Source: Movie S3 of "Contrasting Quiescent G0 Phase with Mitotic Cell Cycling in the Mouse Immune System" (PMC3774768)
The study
The authors use transgenic mice carrying Fucci cell-cycle probes to follow quiescence and proliferation of immune cells in lymphoid organs, by flow cytometry and two-photon microscopy.

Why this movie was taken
It views cells inside a lymph node after immunisation. A #639/#474 double transgenic mouse was injected in the rear footpad with CFA emulsion containing TNP-KLH; three days later the draining popliteal node was dissected and kept at 37°C in oxygenated medium. Red is mKO2-hCdt1(30/120), a nuclear marker of G1(G0); green is mAG-hGem(1/110), a nuclear marker of S/G2/M. Second harmonic generation was also collected, probably the blue channel. Single panel; z-stacked images 10 µm thick (5 µm steps), reported as every 30 s for 30 min. No clock or scale bar is visible in the supplied frames. The file has about 151 distinct images, more than that interval implies, so the time per frame is unsure. The caption cites Fig. 2f, probably meaning Fig. 5f, the closest zoom.

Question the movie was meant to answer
What cell-cycle marker signals do cells in a draining lymph node show after immunisation, and how do these cells behave over time?

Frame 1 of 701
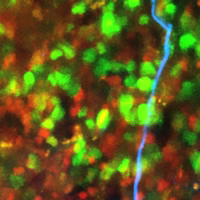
A lymph node three days into an immune response is filled with cells at different cell-cycle stages, and many carry mAG-hGem, the mark of S/G2/M. The Fucci probes borrow the cell's own destruction signals: SCF-Skp2 removes the Cdt1 fragment once S phase begins, while APC/C-Cdh1 removes the geminin fragment from late mitosis through G1. Nuclei carrying mKO2-hCdt1 are therefore in G1 or G0. In cultured fibroblasts the Cdt1 reporter goes on accumulating in cells that enter G0 (PMC8703172), so brightness may hint at rest, but here depth and overlap also set brightness. Normally most node lymphocytes are quiescent and crawl along stromal networks until antigen drives some to enlarge and divide; here TNP-KLH in adjuvant supplied that stimulus.

Many hGem-positive cells are large, rounded and clustered, as expected of activated blasts, although their lineage is not marked. They lie among generally smaller or dimmer hCdt1-positive cells. One elongated cell shows both signals, so it may be crossing from G1 into S, but cells overlapping within the 10 µm stack could look the same. Beaded material nearby also appears in both channels and is probably autofluorescent, perhaps in macrophages, rather than a Fucci signal. The long strand beside the largest hGem-positive cells is probably a collagen fibre seen by second harmonic generation.

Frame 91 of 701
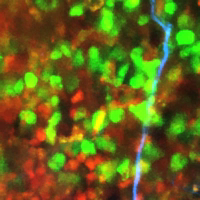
Cells in S/G2/M are moving and deforming without having stopped to divide. Around the nearly fixed collagen fibre, hGem-positive cells change neighbours: two large ones beside it come together into a mass that turns from rounded to angular, while others gather just above. Because the probe is mainly nuclear, these outlines suggest nuclei being squeezed as actomyosin drives amoeboid crawling through crowded tissue, though touching cells blur into one. No clear division appears, so the extra bright profiles are more likely arrivals from neighbouring tissue or depths than daughters.

Motility is uneven. Some hCdt1-positive cells shift and more come into view in the lower tissue, while others barely move. The elongated double-signal cell also stays put, with hCdt1 confined to a strip along a broader hGem-positive body. That persistent offset weakens my G1-to-S reading; two apposed cells, or a phagocyte holding labelled material, could explain it equally well.

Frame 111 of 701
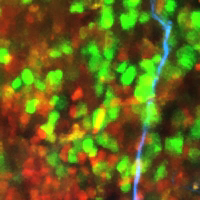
Cells in S/G2/M keep crawling, each on its own course, so duplicating DNA does not anchor them. The angular group beside the collagen fibre comes apart: its finger-like upper member is gone from the cluster by the next image, and a rounded hGem-positive cell appears well above. If this is one cell, it covered more than a body width per image, so a different cell entering the imaged depth is as likely. The angular hGem-positive cell below appears to slide along the fibre and pack against those that remain. This separation supports separate touching cells rather than one large cell. The large cell across the fibre moves off sideways, and two farther down take different directions. With the fibre, the hCdt1 strip of the double-signal cell and a bright hCdt1-positive neighbour all fixed, tissue drift in the plane cannot explain this.

Fibre-guided crawling would fit amoeboid migration, but cells shift far enough between images that some matches are guesses. One large cell below dims, more likely by leaving the imaged depth than by degrading hGem, since no paired daughters appear. The still cells may be resting, held by adhesion, or non-lymphoid.

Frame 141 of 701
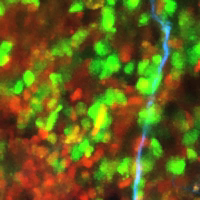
S/G2/M cells are reshaping as they crawl and still change partners. Across the fibre, a large hGem-positive cell travels about one body width down the fibre's axis, going from angular to wedge-shaped to rounded while keeping its signal. Such cycles of stretching and rounding fit actomyosin-driven amoeboid movement. Farther left, a bent hGem-positive profile becomes a thin rod, probably as its nucleus squeezes between neighbours. The large oval cell near the fibre cluster seems to cross to another group, leaving a smaller companion behind, though that match is uncertain. The cluster itself now resolves into several bodies, one lying along the fibre. Not every cycling cell roams: one hGem-positive pair at the left barely moves.

The double-signal strip holds its shape and place while hGem-positive material gathers and shifts around it. That further weakens my single-cell G1-to-S reading; a stationary cell, perhaps stromal or an autofluorescent phagocyte, touched by passing blasts fits better. I see no clear division.

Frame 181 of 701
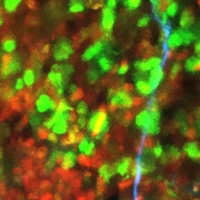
A blast in S/G2/M breaks contact with its neighbour and crawls to a new one, keeping its hGem signal throughout. It peels off the double-signal cell, rounds up, then elongates and moves two to three body lengths left over four images, ending pressed against the rod-shaped cell. If the images are the reported 30 s apart, it covers about one body length a minute, a plausible pace for amoeboid crawling. A second hGem-positive cell, to the left of the rod, also ends beside it. This fits brief, repeatedly remade adhesions, though nothing here shows whether the contacts carry signals or reflect crowding.

The departure shows that part of the hGem-positive mass around the double-signal strip was a passing cell. However, a narrower hGem-positive envelope remains on both sides of the strip, so a single double-signal cell, or a phagocyte with engulfed material, remains possible.

I earlier read the rod as a squeezing nucleus, but it has held its place and now shows pointed ends, so it may be a sessile, branched cell. Above, a blast cluster loosens into separate elongated bodies; without condensed, paired daughters, this looks like dispersal, not division.

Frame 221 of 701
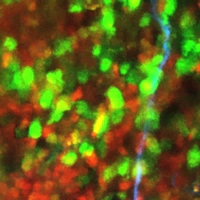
Blasts in S/G2/M keep detaching and crawling, and the collagen fibre does not confine them. The hGem-positive mass on the fibre splits as a large cell leaves sideways, elongates and ends up near the double-signal cell, while a dimmer hGem-positive body stays behind. The mass was therefore probably overlapping cells. With no condensed, paired daughters, this looks like separation rather than division.

The blast beside the rod also moves off, down and left. It looks double-labelled as it passes an hCdt1-positive cell, then lies apart from it with hGem alone. Such brief double signal is overlap within the stack, since a real cell-cycle switch would not reverse so quickly.

The rod now resolves into a rounded, mixed-signal body and a tapered hGem-positive one, so my sessile, branched-cell reading was probably wrong. The double-signal strip persists, but hGem now lies mainly on its right side. This lopsided, changing envelope favours neighbours touching a stationary cell. By contrast, the larger cell of the left-hand pair stays put while more hGem-positive material gathers against it.

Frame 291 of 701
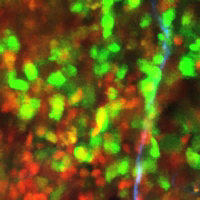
Blasts in S/G2/M go on cycling through stretched and compact shapes, as amoeboid cells do when they work through gaps. The isolated one at lower left holds round, then indents into a pointed crescent and moves left before I lose track of it. Its neighbour above compacts and briefly becomes a long club; only rounded or oval bodies remain afterwards, though which is which is uncertain. The two bodies of the former rod stay pressed together throughout, retracting their taper only at the end, so some contacts, or perhaps one polarised cell, outlast the traffic.

On the collagen fibre, the hGem-positive mass stays rounded for most of the interval, then tapers down the strand, probably as one member crawls along it. The fibre may therefore guide some cells without confining them.

The large blast above the double-signal cell turns angular and fades quickly, more likely leaving the imaged depth than degrading hGem. A nearby hCdt1-positive cell gains, loses and regains hGem signal, again indicating overlap. I see no clear division.

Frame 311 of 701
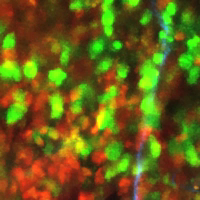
A blast in S/G2/M probably crawls along the collagen fibre. The hGem-positive mass that had begun to taper first stretches down the strand, then separates into an upper group and a rounded body below, with a dimmer profile beneath. This strengthens the earlier reading that the fibre guides some cells.

Elsewhere, motility and anchorage coexist. The bent blast at far left pulls its two arms into one compact body, then spreads below an hCdt1-positive neighbour, consistent with actomyosin-driven reshaping. Farther right, a lobed blast changes outline but stays put while a slimmer hGem-positive cell touches it and apparently moves away. More hGem-positive material gathers beside the double-signal strip, probably from a passing cell.

Across the fibre, one large, bright hGem-positive profile becomes two smaller, dimmer ones. This could be late mitosis, but overlapping cells separating is more likely, since the two differ in brightness and no condensed plate appeared. Matched hGem loss would favour division.

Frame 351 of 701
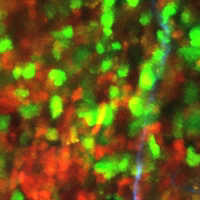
A blast in S/G2/M reaches the double-signal strip from the left. At first, the hGem-positive material on the strip's right thins and fades, leaving only a narrow edge. A rounded blast to the left then extends a lobe and packs against the strip, while the right side broadens again. Meanwhile the hGem-positive body lying over the strip shifts up along it and partly back, so more, then less, of the hCdt1-only tail is bared. The hCdt1 strip itself does not move. Signals that slide past each other suggest two overlapping cells rather than one nucleus holding both probes; the thin, fixed strip would fit a stromal cell, though its lineage is not marked.

On the collagen fibre, the lower rounded blast slides off sideways, leaving a dimmer hGem-positive body behind. If the fibre guided it, that contact was temporary. Below, a large, dim hGem-positive cell apparently moves down-left and spreads beside an anchored oval one, while the lobed blast at left still stays put.

At lower left, hCdt1-positive nuclei become crowded and brighter. Arriving G1/G0 cells could do this, but the fibre's second-harmonic signal is fading steadily, so a different depth may be coming into view.

The suspected daughters across the fibre cannot be followed as a matched pair losing hGem, so division remains unsupported.

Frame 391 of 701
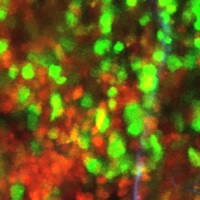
A blast in S/G2/M crawls off the double-signal cell, stretching along its right side and reaching below it before the connection thins and breaks. It then rounds up and moves farther down, keeping its hGem signal. The blast that had packed in from the left has already gone from that side; it may have crossed over, but I cannot trace it. Only a thin hGem-positive rim remains around the unmoved core, then widens again at lower right, so visitors explain much of the envelope but perhaps not all.

To the left, the anchored oval blast extends a long, thin tail, then pulls most of it back while its body stays put. This fits actomyosin contraction against a lingering adhesion, so anchored cells can still be contractile.

Beside the collagen fibre, a wedge-shaped blast broadens into a two-lobed mass. With a dim hGem-positive body already just below, two cells overlapping is likelier than division, and no condensed chromosomes or matched daughters appear.

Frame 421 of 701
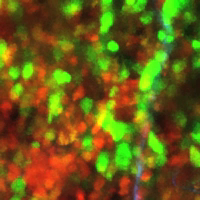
A blast in S/G2/M leaves the collagen fibre and reaches the double-signal cell. The two-lobed mass first separates into a dimmer upper body, which stays beside the fibre, and a brighter lower blast with a pointed tip toward the double-signal cell. Unequal bodies and no visible loss of hGem favour two overlapping cells over division. The lower blast then apparently stretches sideways and packs against the right side of the double-signal cell, although a second hGem-positive cell may contribute to this elongated profile. Once again the core and its hCdt1-only tail stay put, so this looks like another visit to a fixed cell; whether chemoattraction, adhesion or crowding brings blasts here is unknown.

Farther up the fibre, the large rounded hGem-positive mass narrows and lengthens roughly along the strand, probably as its cells align with it. The blast that recently left the double-signal cell shifts sideways and becomes more oval, while the tailed blast at left remains anchored with its tail still out.

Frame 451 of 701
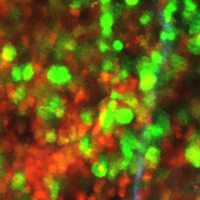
A blast in S/G2/M rounds up against the hCdt1 strip, broadens, then separates to the right as a smooth oval. The hGem signal lying over the strip weakens while the visitor presses in, then a slim hGem-positive body is left along the strip's right side and hGem brightens again over its upper part. The hCdt1 strip stays constant throughout. Division could also give two bodies, but one is slim and no condensed plate appears, so a visitor displacing a body already there is likelier. The two signals again change independently, which supports overlap of separate cells.

To the left, the anchored blast keeps its tail at first, then loses it as its body dims and becomes patchy, probably by retracting and sliding out of the imaged depth. Just above, the lobed blast turns triangular, then nearly doubles in profile area between two images and stays large, rounded and bright. Mitotic entry could do this, since nuclear envelope breakdown would spread hGem through the cell, but a depth shift or overlap fits too; matched daughters would decide.

Beside the fibre, the spindle-shaped blast apparently shortens and rounds, while the large oval blast across from it becomes irregular and branched, consistent with amoeboid reshaping.

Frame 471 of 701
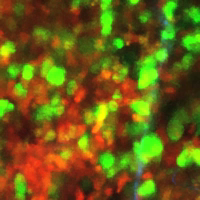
Blasts in S/G2/M converge on the lower collagen fibre. The hGem-positive cell across the fibre becomes a tall, bright column, probably including a branched body sliding down onto its neighbour. Meanwhile, a blast on the other side reaches toward the strand, and the group ends as one large, rounded body with a lobe across the fibre. Mitotic rounding could contribute, but cells packing together explains the size and lobe better. Another blast climbs into view alongside the fibre below.

The oval visitor moves farther from the hCdt1 strip and becomes wedge-shaped beside the fibre. The slim hGem-positive body along the strip's right side dims and largely disappears, probably going out of depth. A compact hGem-positive body nevertheless remains over the upper strip and extends farther toward its upper end, leaving the lower half as an hCdt1-only tail. So the tail is uncovered by a sliding or exchanged neighbour rather than grown.

The rounded blast at left becomes more compact but remains single and bright, so mitotic entry stays unproven. At far right, a large hGem-positive profile becomes two touching bodies; division or overlap could produce this.

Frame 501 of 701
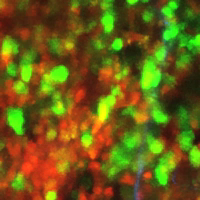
Blasts in S/G2/M disperse from the lower collagen fibre, undoing the crowding seen last time. The large rounded hGem-positive mass splits into unequal bodies. The larger shifts across the strand and fades into a dim group there, probably leaving the imaged depth, while the smaller stays bright on the other side and rounds up. Because several cells had just converged here and the two bodies differ, separation of packed cells explains this better than division.

The wedge-shaped former visitor stretches along the fibre, then crosses it and angles away with a trailing tail, so the strand is no barrier. Its hCdt1-positive neighbour stays behind. The blast below climbs away from the fibre and packs against one member of the far-right pair as that pair separates.

At left, the suspected mitotic blast flattens and becomes oval without producing daughters, weakening that reading. Another blast crawls in farther below and tapers. A small hGem-positive neighbour now presses onto the unmoved double-signal core.

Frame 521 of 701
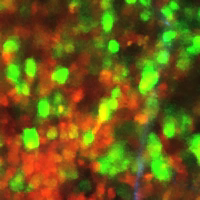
Blasts in S/G2/M keep crawling and parting, and at left another brief double signal comes apart. A blast overlapping a small double-signal spot first extends sideways, then becomes a separate hGem-positive oval; the spot stays put with only a dim hGem halo. Visitor and stationary body therefore look like different cells, much as at the larger double-signal core, which also holds its place. Just below, the large tapered blast travels down and right, drawing in its tail and becoming blocky, as expected of amoeboid crawling with rear retraction.

The suspected mitotic blast turns angular, then forms a small side lobe, still as one bright body. Mitosis now looks unlikely, though early arrest cannot be excluded.

Beside the lower fibre, the dim group regains a bright body, then becomes a patchy, many-lobed mass. This recovery supports my reading that the earlier fading was a depth change rather than hGem loss. Across the strand, the former visitor probably continues away and rounds up, while two other blasts join end to end.

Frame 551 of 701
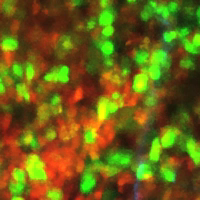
Blasts in S/G2/M stretch, separate and travel, often in file. At left, the oval blast that had parted from the small double-signal spot crawls down, trailing a dim hGem-positive tail toward that spot, then dims to a patchy remnant, probably leaving the imaged depth. The blocky blast ahead of it moves down more than a body width with its hGem still strong; its growing hCdt1 tint most likely comes from the G1/G0 cells it crosses.

Along the upper fibre, hGem-positive cells line up into one long column, then resolve into several bodies. Farther down, the lower of the two joined blasts broadens across to the strand and becomes two bodies, while another hGem-positive cell emerges from the patchy mass and moves down.

Near the top, one oval lengthens into two touching bodies. A similar smaller body was already distinct at the foot of this oval in earlier images, then overlapped it, so this is probably two neighbours parting rather than a division. The pair also differs in size and keeps its hGem. The suspected mitotic blast gains an unequal, dimmer side body, so mitosis stays unproven. The hCdt1 strip remains fixed.

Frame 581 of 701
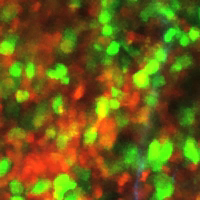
Blasts in S/G2/M link up and then regroup beside the lower fibre. The column-shaped blast touches its oval neighbour while a third, lying on the strand, stretches toward them, making one diagonal chain. The chain then shortens into two large hGem-positive bodies side by side with a dimmer lobe below, and the strand is left nearly bare. This heart-shaped pair could pass for daughters, but its two main members were probably already separate before they met. Along the upper fibre, blasts likewise merge into a rod, then resolve into three in file.

At lower left, the blocky blast travels right, flattening, rounding up, then becoming lobed, probably as it meets another blast. It keeps its hGem throughout.

The body on the right of the double-signal core pinches into a separate round cell while the core and tail stay fixed, again fitting a visitor. The suspected mitotic blast keeps changing lobes without forming matched daughters, so amoeboid reshaping now explains it better.

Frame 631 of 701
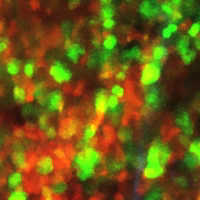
Blasts in S/G2/M meet, stretch into chains and compact again, on both sides of the collagen fibre. At lower left, the large lobed blast crawls right and upward and meets a second hGem-positive cell; together they form a long diagonal rod, which shortens into a lobed mass below the double-signal cell. Beside the lower fibre, the heart-shaped pair fuses into one slanted, then narrow column with a rounded foot. Daughters should separate and lose hGem together, so this re-merging supports two overlapping cells. The three blasts along the upper fibre likewise merge into a spindle, then contract to a large body with a smaller one above.

Cells in G1/G0 also change: the large hCdt1-positive neighbour of the double-signal cell becomes irregular and breaks up, so it was probably several cells. As it does, the fixed core's tail stands out as a broader hCdt1 strip, still anchored. The suspected mitotic blast bends and rounds without dividing.

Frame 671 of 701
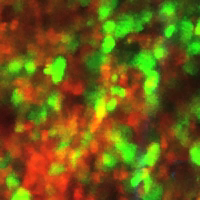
Blasts in S/G2/M that had packed together come apart again and crawl off separately. The lobed mass below the double-signal cell splits early into two hGem-positive bodies. The upper one rounds up, then elongates down and right toward the collagen fibre, while the lower goes from triangular to rounded and shifts right. Two cells had joined to make this mass, and both keep hGem, so this is separation rather than division. Beside the lower fibre, the column also parts: its upper member becomes a spindle, then a stout oval, while its foot crosses the strand and forks into unequal arms, probably overlapping cells.

Higher up, a diffuse hGem-positive mass moves left and spreads against a file of blasts, while the large blast on the fibre lengthens and joins another.

The double-signal core and hCdt1 tail stay fixed as the hGem-positive body at the tail's tip fades away, so that too was probably a visitor. The suspected mitotic blast elongates with a small side lobe, still without matched daughters.

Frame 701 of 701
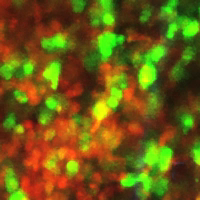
Blasts in S/G2/M crawl, meet and part right to the end of the movie. The blast that was heading for the lower collagen fibre probably reaches it, angles against the oval cell already there, merges with it in outline, then lies beside it as a separate hGem-positive body. That final pair resembles daughters, but its members appeared separate before meeting. Higher up, another blast crawls left into the file.

The suspected mitotic blast extends upward, then an hGem-positive body separates above it while the original becomes triangular with a trailing tip. Daughters should lose hGem, yet both stay bright, so a second cell touching and leaving fits better, though division cannot be excluded.

The double-signal area now looks rounder, with hGem-positive cells queued against it, but the hCdt1 signal beneath is still a slanting strip in the same place. The rounding therefore belongs to the hGem-positive body covering its upper part, as expected if a separate cell lies over a sessile one. Below, the hCdt1-positive mass breaks into small profiles, consistent with crowded G1/G0 lymphocytes. Overall, S/G2/M blasts remain motile, without a convincing division.

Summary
Three days after immunisation, the draining node holds many S/G2/M cells among G1/G0 cells. The probes read out proteolysis: SCF-Skp2 removes the Cdt1 fragment in S phase, and APC/C-Cdh1 removes the geminin fragment from late mitosis through G1. The file holds 71 distinct images, one every ten frames; at the reported 30 s each, it spans about 35 minutes, close to the stated 30.

From frames 1 to 221, hGem-positive blasts, probably activated lymphocytes, split from clusters and crawled, alternating stretched and compact shapes as expected of actomyosin-driven amoeboid movement. From 221 to 421, several apparently visited a stationary hCdt1-positive strip, and some followed the collagen fibre briefly. From 421 to 521, blasts crowded beside the lower fibre and then dispersed. From 521 to 701, they joined into chains and separated again, while other hGem-positive cells barely moved. An hCdt1-positive area at lower left became denser. The fibre's second-harmonic signal faded steadily to less than a tenth of its starting contrast by 701. In the wider movie of the same region, another collagen bundle brightened meanwhile, so the imaged depth very probably drifted. That could explain some arrivals, losses and changes in shape. I saw no convincing division or probe switch.

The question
The movie answers the question partly. It clearly shows both signals: hGem-positive S/G2/M cells, many of them large, are mixed with hCdt1-positive G1/G0 cells (frames 1, 221 and 701). It also shows that many S/G2/M cells stay motile and change shape and neighbours (91–141, 181–221, 391–421 and 501–581), while a minority stay put. The isolated blasts followed most easily moved about half a body width per image, so roughly one body width per minute. If a blast is about 10 µm across, that is near 10 µm/min, similar to the 8–10 µm/min reported for T cells after they leave dendritic cells (PMC4459086); no scale bar confirms it. The hCdt1 pattern rearranged between images almost as fast as the hGem pattern, so G1/G0 cells probably move too. Brief double signals came apart again (221 and 521), which fits overlap better than G1-to-S transition.

It does not show lineage, antigen specificity, G0 versus G1, or completed mitosis, and half an hour is short beside a cell cycle. Comparing speeds between phases would need tracking, since hCdt1-positive cells are dimmer and crowded. An unimmunised control would be needed to attribute the behaviour to immunisation.

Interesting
First, a thin hCdt1-positive strip stays in place throughout while the hGem-positive body over it slides from its middle to its upper end, and other blasts press against it and leave (1, 261, 341, 421, 481 and 701). The apparent double-signal cell is therefore probably two overlapping cells. The strip could be a stromal cell nucleus; I am fairly sure it is sessile, but unsure of its identity and of any signalling. Full-resolution depth stacks, stromal and CD11c reporters, and contact times compared with randomised tracks would test this.

Second, some places hold hGem-positive cells for nearly the whole movie, notably beside the upper fibre, in the vertical file near the top and in the pair at far left (1 to 701). The cells could be antigen-engaged, adherent or approaching mitosis. In other nodes, activated CD4 T cells often move slowly in confined swarms (PMC4459086). My confidence is moderate, because one cell may replace another. Sparse photoconversion, with integrin or antigen-presentation blockade, would test it.

Third, hCdt1-positive cells at lower left become denser in steps, rising to about 181, dipping near 241, then climbing quickly to about 331 and staying high. This could be G1/G0 cell recruitment or a zone boundary, but the depth drift makes a new plane coming into view at least as likely. Deeper, drift-corrected stacks with B- and T-zone markers would decide.

